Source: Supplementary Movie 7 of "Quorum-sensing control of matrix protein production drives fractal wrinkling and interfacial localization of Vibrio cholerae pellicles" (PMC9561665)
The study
The authors grow the bacterium Vibrio cholerae in LB medium under a layer of mineral oil and photograph the liquid-liquid interface, where cells can form a floating community called a pellicle. They use mutants to ask how extracellular matrix proteins and quorum sensing (cell-cell chemical signalling) affect its shape.

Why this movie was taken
It is one of a set comparing quorum-sensing mutants. The strain is luxO D61E ΔhapR, made in wildtype V. cholerae: LuxO D61E mimics phosphorylated LuxO and locks cells in the low-cell-density signalling state; hapR, the gene for the high-cell-density master regulator, is deleted. Single panel, viewed from above with a single lens reflex camera and telephoto lens, in a well of a 12-well plate at room temperature (20-21 °C). There is no fluorescent marker; brightness is light from the sample. The printed clock runs from 24:00 to 84:30 h after the culture was set up, about 30 min per frame. Scale bar 4 mm.

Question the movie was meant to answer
What does the interface of this double mutant look like over time, and how does its surface pattern compare with those of the luxO D61E and ΔhapR single mutants?

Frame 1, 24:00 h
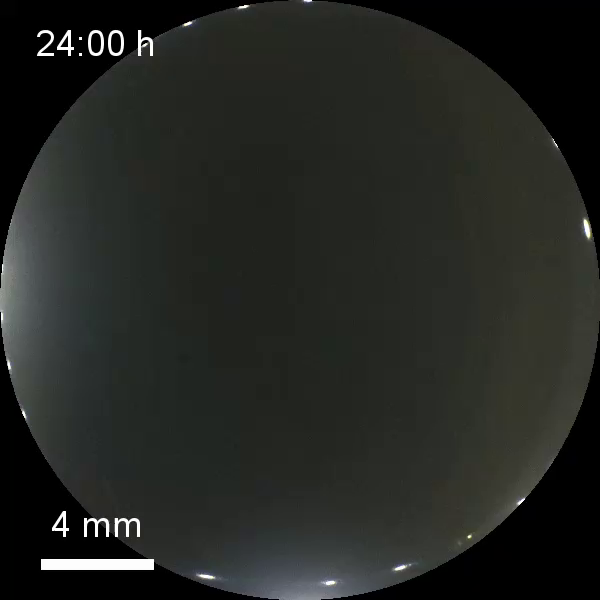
This well holds a *Vibrio cholerae* population in LB under oil, where cells that reach the oil-water interface can bind one another into a floating pellicle. From other work, the binding matrix is Vibrio polysaccharide plus the proteins RbmA, RbmC and Bap1. A cohesive film that keeps growing inside a fixed wall builds up compressive stress, which it can release by buckling into wrinkles or folds.

Quorum sensing normally limits this. At low density, phosphorylated LuxO drives the Qrr small RNAs, which block HapR production and promote AphA. At high density LuxO is dephosphorylated, HapR accumulates, and it represses matrix genes. Here LuxO D61E should keep Qrr production on however crowded the cells become, and HapR is absent altogether, so the matrix brake should be off. The double mutant therefore tests whether locked LuxO signalling shapes the surface only by lowering HapR, or also through other Qrr targets such as AphA.

At 24 h the population has made no film that visibly deforms the interface: the surface is smooth from wall to centre, without wrinkles or patches, and the brighter margins are probably just lighting. Cells may already be dividing below or forming a thin, flat layer, but this unlabelled view cannot reveal either.

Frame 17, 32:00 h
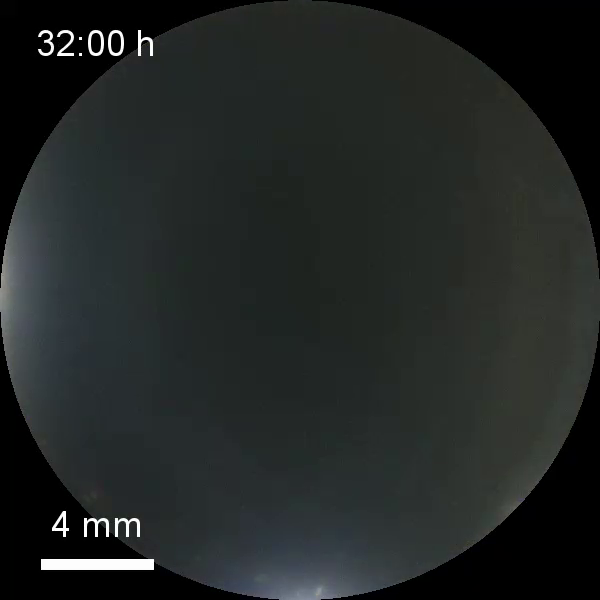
The population still has no film that buckles: after eight more hours the interface stays smooth from wall to wall, so any layer there is too thin, too soft or too little compressed to wrinkle. Loss of HapR alone does not explain this lag. In the companion ΔhapR movie, ridges already cross the film by 31:00 h, so locked LuxO may be delaying the double mutant through something other than HapR, although well-to-well differences could also shift the timing. Cells must first accumulate at the interface, secrete enough matrix to link into a continuous sheet, and then outgrow the space the wall allows; one or more of these steps is probably slower here.

Nothing in the light from the well reports growth reliably. The sharp glints along the wall fade and are nearly gone by about 30 h, and the glow from the margins becomes more even, but the centre first dims and then brightens back to about its 24 h level. Scattering cells, a shifting meniscus or unsteady lighting could each do this, so it is not evidence of a pellicle.

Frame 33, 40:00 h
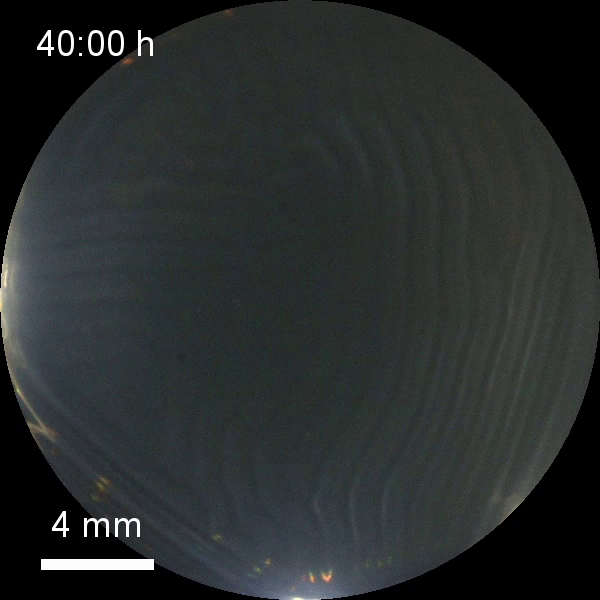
The population has now joined into a continuous elastic pellicle that has buckled. The interface is still smooth at 39:00; at 39:30 the first faint ridges appear beside parts of the wall, and by 40:00 regular ridges 1.0 to 1.1 mm apart cross much of the well. A change this abrupt suggests a mechanical threshold: a flat, matrix-linked film was probably already growing unseen, storing compression until bending cost less than further squeezing. In other V. cholerae pellicles under oil, the flat layer likewise reaches confluence before it buckles (PMC8157956). Faint bands along part of the wall in the preceding hours may mark that film, though a shifting meniscus could also cause them.

Ridges form perpendicular to the strongest compression, so the stress differs around the well. On one side they run roughly along the wall, implying inward compression; on the opposite side many run inward from the wall, implying compression along it. The centre stays nearly smooth. In floating sheets generally, spacing reflects film bending stiffness against the supporting liquid. This film wrinkles without HapR, so HapR is not needed for buckling, but this well alone cannot separate LuxO's contribution.

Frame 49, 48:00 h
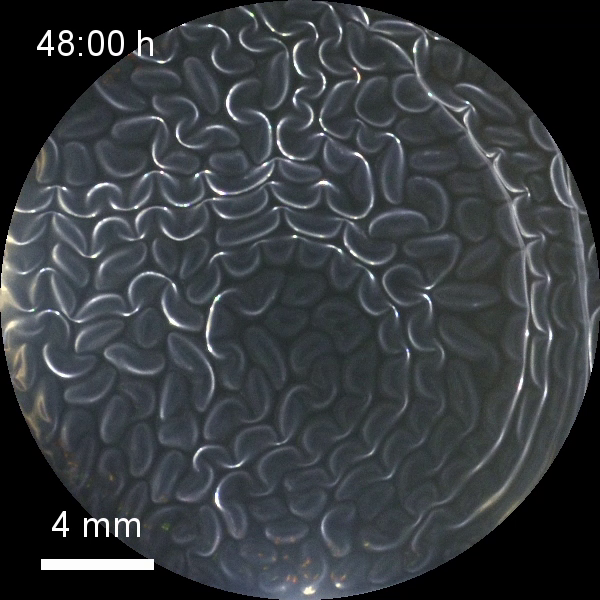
The pellicle is now being compressed in both in-plane directions and has buckled a second time. Some ridges are already kinked at 40:30, and by 41:00 to 41:30 many have bent into zigzags or broken into short, curved segments, as expected if cells throughout the sheet keep dividing and secreting matrix while the wall confines them. Other V. cholerae pellicles also form curved ridges transverse to their first wrinkles (PMC8157956). The centre buckles last, at about 42:30 to 44:00, perhaps because the film there is thinner or less compressed.

Across most of the sheet the layout is then set: individual ridges stay recognisable but brighten and narrow into sharp crests around blister-like lobes, so continued growth mainly deepens existing relief. The exception is the side where ridges ran along the wall. There the long, evenly spaced ridges persist to about 44:30, and by 48:00 the inner ones have broken into lobes while a few near the wall have sharpened into folds, suggesting that some deepen at their neighbours' expense. No tear is visible, so the matrix still holds the sheet together.

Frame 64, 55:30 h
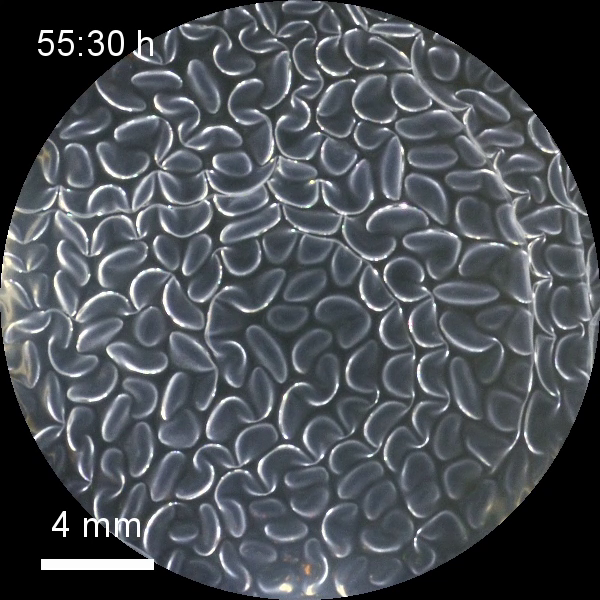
The pellicle keeps growing against a layout it has already fixed, so added film goes into relief rather than new pattern. Most lobes can be followed in place from 48:00 to 55:30, gradually gaining brighter, more complete outlines and clearer dark grooves. This fits continued division and matrix secretion steepening each lobe, while a thicker film scattering more light could add to the brightening. Lobes that hardly drift suggest a solid-like, cross-linked sheet.

The centre is catching up: its faint lobes become nearly as well defined as those around them, so its late buckling was a delay rather than a lasting inability to wrinkle.

Beside the wall with long folds, those folds become kinked and shorter, and rounded lobes fill the strips between them. Compression along the wall is probably now being released there too. The earlier idea that a few folds would take over is therefore weakened; the pattern is becoming more uniform, with no visible tear.

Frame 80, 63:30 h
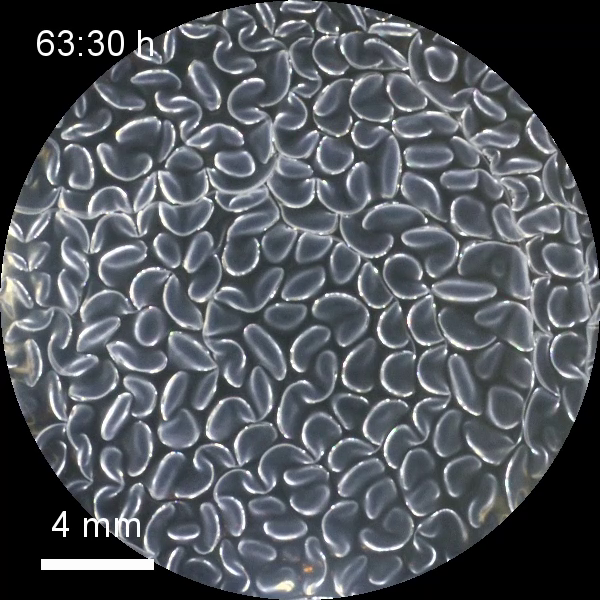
The pellicle is still being compressed, but it now takes up the strain mostly within existing lobes. Nearly every lobe can be followed in place through these eight hours, while many gain a bright edge all the way round instead of on one side. Continued cell division and matrix secretion would steepen their flanks in this way, although a thicker film scattering more light would also brighten them. The central lobes are now about as well outlined as their neighbours, which supports delayed buckling there.

A few places do rearrange, mostly along old long folds. Between the centre and one wall, stacked lobes narrow and press together as a neighbour's edge advances over their position. Beside the opposite wall, short stretches of the long fold crumple into small, tight creases by about 61:00. Film is probably being drawn into these folds, where bending is already concentrated. A small local rupture cannot be excluded at the creases, but no gap opens, so the matrix still holds the sheet together.

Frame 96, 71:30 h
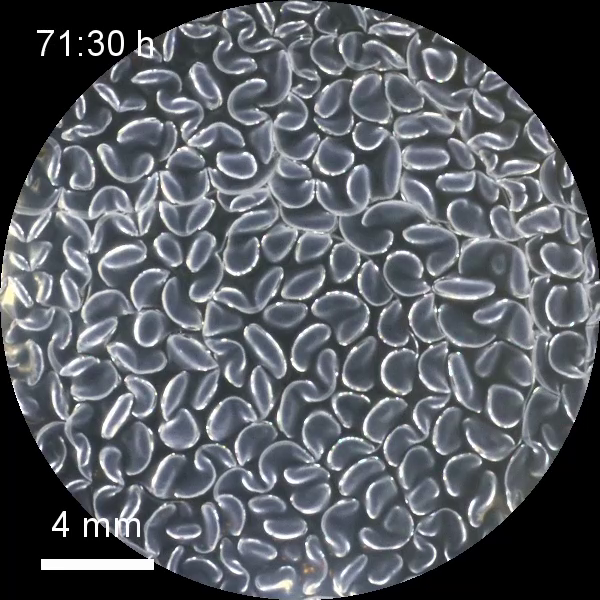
The pellicle is remodelling more slowly but has not settled: nearly every lobe keeps its place and neighbours through these eight hours, and typical lobe edges shift only about 0.06 mm, against 0.10 mm in the previous eight. Net film growth has probably slowed as nutrients or oxygen run short; other V. cholerae pellicles grow more slowly under oil because oxygen is limited (PMC8157956). The existing folds may instead simply be absorbing what is still added. Slightly brighter, more continuous lobe rims fit a little more steepening or thickening.

The remaining strain goes mainly into old folds. Between the centre and one wall, a curved lobe's edge spreads along a fold and crowds the lobe beside it, and nearby stacked lobes look narrower and pressed together, perhaps partly overlapping. A faint dimple within one broad lobe becomes a clearer ring, a small hint of local secondary buckling.

The tight creases near the wall become less jagged and no gap opens, which weakens the rupture possibility. Without HapR, the pellicle shows no sign of breaking up or dispersing by 71:30.

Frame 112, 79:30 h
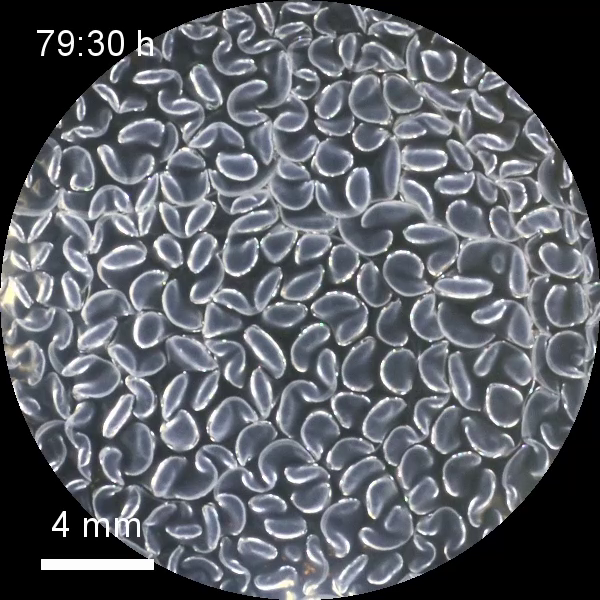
The pellicle now only creeps: almost every lobe keeps its place and neighbours through these eight hours, typical lobe edges move about 0.04 mm, and no new round of wrinkling crosses the sheet. Cell division and matrix secretion are probably adding little film now, although lobes that are already steep could hide modest growth. The folds neither sag nor flow back, as expected of a cross-linked sheet, but a wall that keeps an elastic film compressed would hold them just as well.

The few changes remain local. Near the centre, a bean-shaped lobe gains a deeper crease, and between two neighbouring lobes a thin curved ridge shrinks and disappears by about 78 h, as if its film were drawn into the lobes beside it. Along the old fold between the centre and one wall, the curved lobe's arm lies closer to its neighbour, which looks slimmer. The dimple in the broad lobe persists as a slightly clearer ring, supporting local secondary buckling. Nearby, a faint lobe gains a brighter, more defined outline, probably through late steepening.

No gap or retreat from the wall appears, so the HapR-lacking population still shows no visible dispersal at 79:30.

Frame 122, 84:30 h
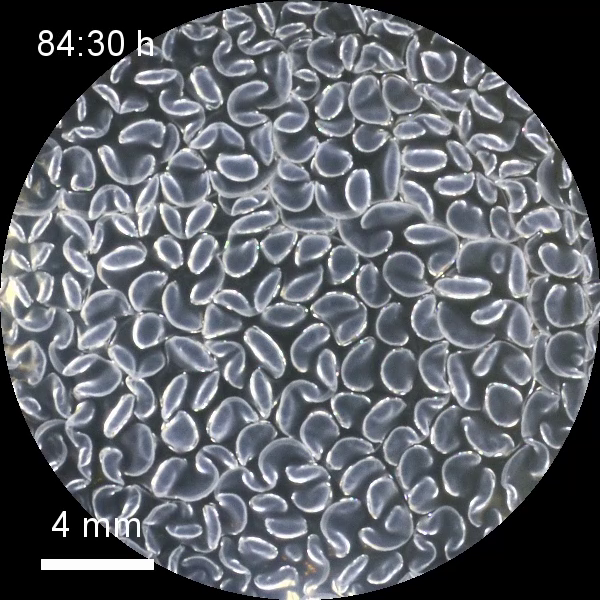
The pellicle is still creeping, too slowly to notice between neighbouring frames: over these last five hours lobes keep their places and neighbours, but typical edges move about 0.02 mm, roughly eight times the difference between successive frames and the same pace as in the hours before. Remodelling has therefore levelled off at a low rate rather than stopped. Growth and matrix secretion are probably adding little area now, with nutrients or oxygen a likely limit; slow relaxation of a compressed film could look the same, and the cells could still be alive and maintaining matrix.

The double mutant ends as an intact pellicle of smooth, rounded lobes, with no visible dispersal. In other work, HapR made at high density suppresses biofilm formation and dispersal follows (PMC9578409), so its absence fits, but nutrient conditions could also matter.

Locked LuxO clearly adds something beyond HapR loss. The companion ΔhapR film buckles by 31:00 h and by 69:30 has finely crumpled, angular relief, whereas luxO D61E alone buckles at about 47:20 and ends with smooth lobes like these. The double mutant thus resembles luxO D61E in pattern, which points to a Qrr effect that does not pass through HapR.

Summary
Vibrio cholerae* cells at the oil-medium interface can bind one another through secreted matrix, and a film growing inside a fixed wall becomes compressed until it buckles. In this strain the HapR brake on matrix genes is absent and LuxO signalling should stay in its low-density state. The interface stayed smooth from 24:00 to 39:00, while a flat film was probably growing unseen. The first ridges appeared at 39:30, and by 40:00 ridges 1.0 to 1.1 mm apart crossed much of the well, in differing directions that imply uneven stress. By 41:00 to 41:30 many had bent or broken into short segments, showing compression in both in-plane directions, and the centre followed at about 42:30 to 44:00. Through 55:30 and 63:30 the lobes mostly kept their places while their rims brightened, probably through steepening or thickening, and long folds kinked or crumpled locally. Movement of lobe edges halved from about 0.04 mm per five hours after 55:30 to about 0.02 mm after 71:30, then held steady to 84:30. The sheet remained intact.

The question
This movie shows the double mutant's interface: smooth at 24:00, ridged at 40:00, and covered by smooth, rounded lobes from 55:30 to 84:30. HapR is therefore not needed for wrinkling. The companion movies supply the comparison. ΔhapR buckles at 30:30 to 31:00, forms long straight folds, and by 69:30 is finely crumpled and angular. LuxO D61E buckles at about 47:20 and ends with smooth, rounded lobes. The double mutant matches luxO D61E in pattern and falls between the two in timing, so locked LuxO delays and smooths the pattern even without HapR. The Qrr RNAs are the likely route: luxO D61E ΔhapR without *qrr1-4* buckles by about 30 h and crumples finely like ΔhapR, while adding back *qrr2* delays buckling to about 52 h and gives rounded ridges again. One well per strain cannot show how much timing varies between cultures.

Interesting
First, the Qrr RNAs appear to restrain the pellicle here, although they are best known for promoting biofilm by blocking HapR and raising AphA (PMC9732341). In luxO D61E ΔhapR cells, deleting *aphA* raised a cyclic-di-GMP reporter, and cyclic-di-GMP acts through VpsR to turn on *rbmA* (PMC9578409). The companion ΔrbmA film also forms broad, smooth lobes, in a different parent strain. Low RbmA is thus a plausible link, but a guess; deleting *aphA* and measuring RbmA in these films would test it.

Second, ridges ran along the wall on one side but inward from it on the opposite side at 40:00. Uneven wall attachment or film growth could cause this. The anisotropy is clear but its cause is not; rotating the plate, changing wall coating and repeating wells would help. The long wall-side folds at 48:00 grow from ridges visible by about 44:00. Closeness to the ridges of 40:00 proves little, because those lay only 1 mm apart; beads on the film could follow them.

Third, the relief persists from 71:30 to 84:30 with only slow creep. Cross-linking may have fixed the folds, or the wall may simply hold an elastic sheet compressed. I am sure of the persistence, not the mechanism. Cutting the film free from the wall would show whether it flattens, and viability staining or added nutrients would test whether growth has stopped.

